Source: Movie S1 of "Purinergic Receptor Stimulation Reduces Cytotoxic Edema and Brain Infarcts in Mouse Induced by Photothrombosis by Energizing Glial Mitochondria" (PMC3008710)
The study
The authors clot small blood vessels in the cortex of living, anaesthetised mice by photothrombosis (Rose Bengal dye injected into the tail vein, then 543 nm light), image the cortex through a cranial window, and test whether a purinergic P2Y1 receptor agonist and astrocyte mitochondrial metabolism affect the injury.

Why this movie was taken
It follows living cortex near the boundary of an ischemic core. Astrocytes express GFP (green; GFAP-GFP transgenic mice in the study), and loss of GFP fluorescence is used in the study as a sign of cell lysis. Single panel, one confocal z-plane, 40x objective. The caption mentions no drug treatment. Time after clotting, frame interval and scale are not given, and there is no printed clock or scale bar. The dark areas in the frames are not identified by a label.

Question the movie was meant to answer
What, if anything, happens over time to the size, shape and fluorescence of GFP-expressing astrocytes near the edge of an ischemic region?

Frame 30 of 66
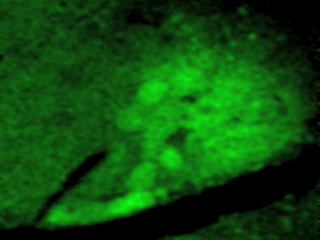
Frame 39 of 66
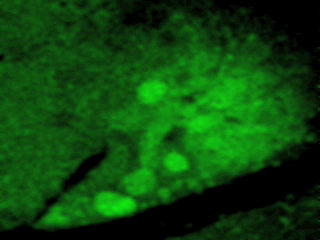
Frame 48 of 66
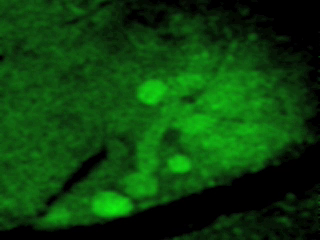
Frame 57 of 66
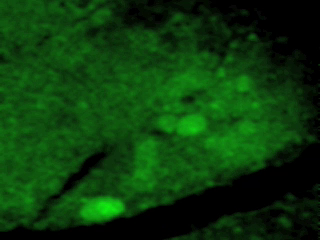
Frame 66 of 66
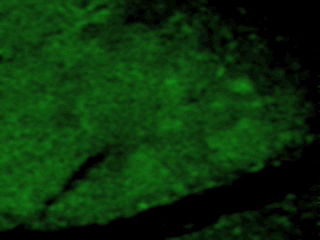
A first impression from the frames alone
Cord keeps its GFP after the body at its base loses its own, so the two may have been separate compartments. Seen: at frame 54 the cord runs into a pale round body. By frame 56 that body has merged into the background, while the cord persists with a blunt lower end through frame 58. Established: soluble GFP diffuses through continuous cytoplasm in seconds, so rupture of a connected body should drain its process. Inference: the cord had already pinched off and resealed, belongs to another cell, or is a perivascular sheath crossing the plane. Sealing processes off from a dying soma would mean that loss of GFP from the soma does not report death of the whole astrocyte. The notes treat the cord as that cell's main process and do not work through this mismatch.

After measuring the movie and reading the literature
Touching swollen brain-cell profiles lose dye separately
Near a small stroke in a living mouse, one swollen green body lost its dye between two frames while the green cord touching it kept its own and slid into the freed space, most likely because they were two swollen profiles that had met earlier, not one cell that had sealed itself in two.

What could not be tested comes first. This is one event in one optical plane, with no membrane marker, plasma dye or frame interval. In the last 13 frames before the event no separate boundary between cord and body can be resolved, and over frames 49-55 their brightness is nearly equal.

What happens. At the edge of a photothrombotic lesion a GFP-filled cord runs from a patch of swollen astrocytes to a round body beside a large dark vessel. Between frames 55 and 56 the body's window falls from 124 to 76, about background and nine times the usual variation, while the middle and lower cord do not change. It is the only large loss at that step. Registration and reference texture show no field-wide focus jump. Over frames 56-59 the cord slides 7-9 pixels into the vacated site. The first reader's observation is confirmed.

What it probably means. The first reader offered resealing, another cell, or a vessel sheath. History favours another profile, probably a neighbouring cell. A gap in this plane separates body and cord in 5 of 5 frames from 18 to 22. The gap then closes, its minimum travelling from about y150 to y166-168 by frames 41-42. The body is brighter than the cord in 18 of 18 frames from 31 to 48, but in only 3 of 7 from 49 to 55. So two profiles met; they were not seen to divide. A notch at y182 that looked like a membrane is static texture and was discarded.

How general. Outside two field-wide steps, 10 large losses were found, 8 with a measurable bright surround; the surround showed no unusual step in 7 of 8. Several sites refill within three frames and may be movement rather than lysis. Only 22-23 and 30-31 repeat the pattern with a lasting loss. Movie S2 cannot test it.

Alternatives. A process that resealed from its own soma remains possible, at about 15%, and movement of the body out of the plane at about 10%. Rupture, cell identity and cause are inferences.

In print. The source paper captions the movie as swelling and oncosis and reads GFP loss as lysis; the passages and nine figures examined do not show or discuss this event. Eight searches found no matching report. The finding is real but mostly ordinary, and does not by itself weaken GFP loss as a sign of astrocyte lysis.

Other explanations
(a) One astrocyte whose process had pinched off and resealed before the soma lost GFP (about 15%). For: no separate seam and near-equal brightness in the last frames; cord blunt at both ends from about frame 53. Against: earlier in-plane gap in 5 of 5 frames, and a seam that closes rather than opens. Out-of-plane continuity is not excluded.
(b) The body moved out of the plane intact (about 10%). For: single plane; cells shift slowly, and some other sites dim and refill, so dimming is not always loss. Against: complete in one frame, the body does not return by frame 66, no registration or texture change.
(c) Perivascular sheath crossing the plane (about 4%). Against: no dark lumen in averaged pictures, and it slides. No plasma dye, so not closed.
(d) Joined, but drainage too slow to see (about 1%). Against: cord unchanged at the step that emptied the body, and only slow dimming over the next three frames.
(e) Field-wide focus step, bleaching, scaling or splice at 55-56: rejected by reference regions. Steps 2-3, 48-49 and 59-60 do show wider changes and may hide time gaps.

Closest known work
Nearest opened: PMC3008710 (source). Same: the same movie, with swollen astrocytes said to lyse and lose GFP. Left as new: only that two touching profiles lose GFP separately, with an earlier gap and later sliding, in one event.
PMC3217904 (opened by keyword passages). Same: soluble cytosolic protein leaves through oncotic membrane pores that can reseal, without whole-cell death. Differs: HeLa cells, serum removal, no processes.
PMC3137632 (opened by keyword passages). Same: in vivo imaging of mouse photothrombosis, with dendrites beading and recovering. Differs: neurons, no astrocyte lysis.
Not opened, abstract openings only: PMC4245134 and PMC3256164 (single astrocyte volume in GFAP/EGFP mice), PMC4825400 (clasmatodendrosis of GFP astrocytes), PMC6362239 (laser removal of endfeet).
Eight searches found no report of this pair of events; the search covers openly licensed titles and abstracts only.

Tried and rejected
Notch at y182 as a membrane: a dip sits at that row through most of the movie; the per-frame minima at y180-182 in frames 51-55 are discarded for the same reason. Bottleneck saddle between cord and body: inconclusive, similar values inside the cord. Seam tracking in frames 40 and 43-50: the minimum falls inside the cord, so it failed there. Cord drop at 59-60 as a delayed response: distant bodies drop too. Events at 9-10, 28-29 and 36-38 as repeats of lysis: sites refill. Events at 48-49 dropped from the count because the field changes more widely there. The -0.7 surround step at 30-31 does not itself show neighbour brightening; only the hand-placed left blob does (192 to 209). Thresholded cord area before frame 53: mask joined the patch. Movie S2 as a replicate: not comparable.

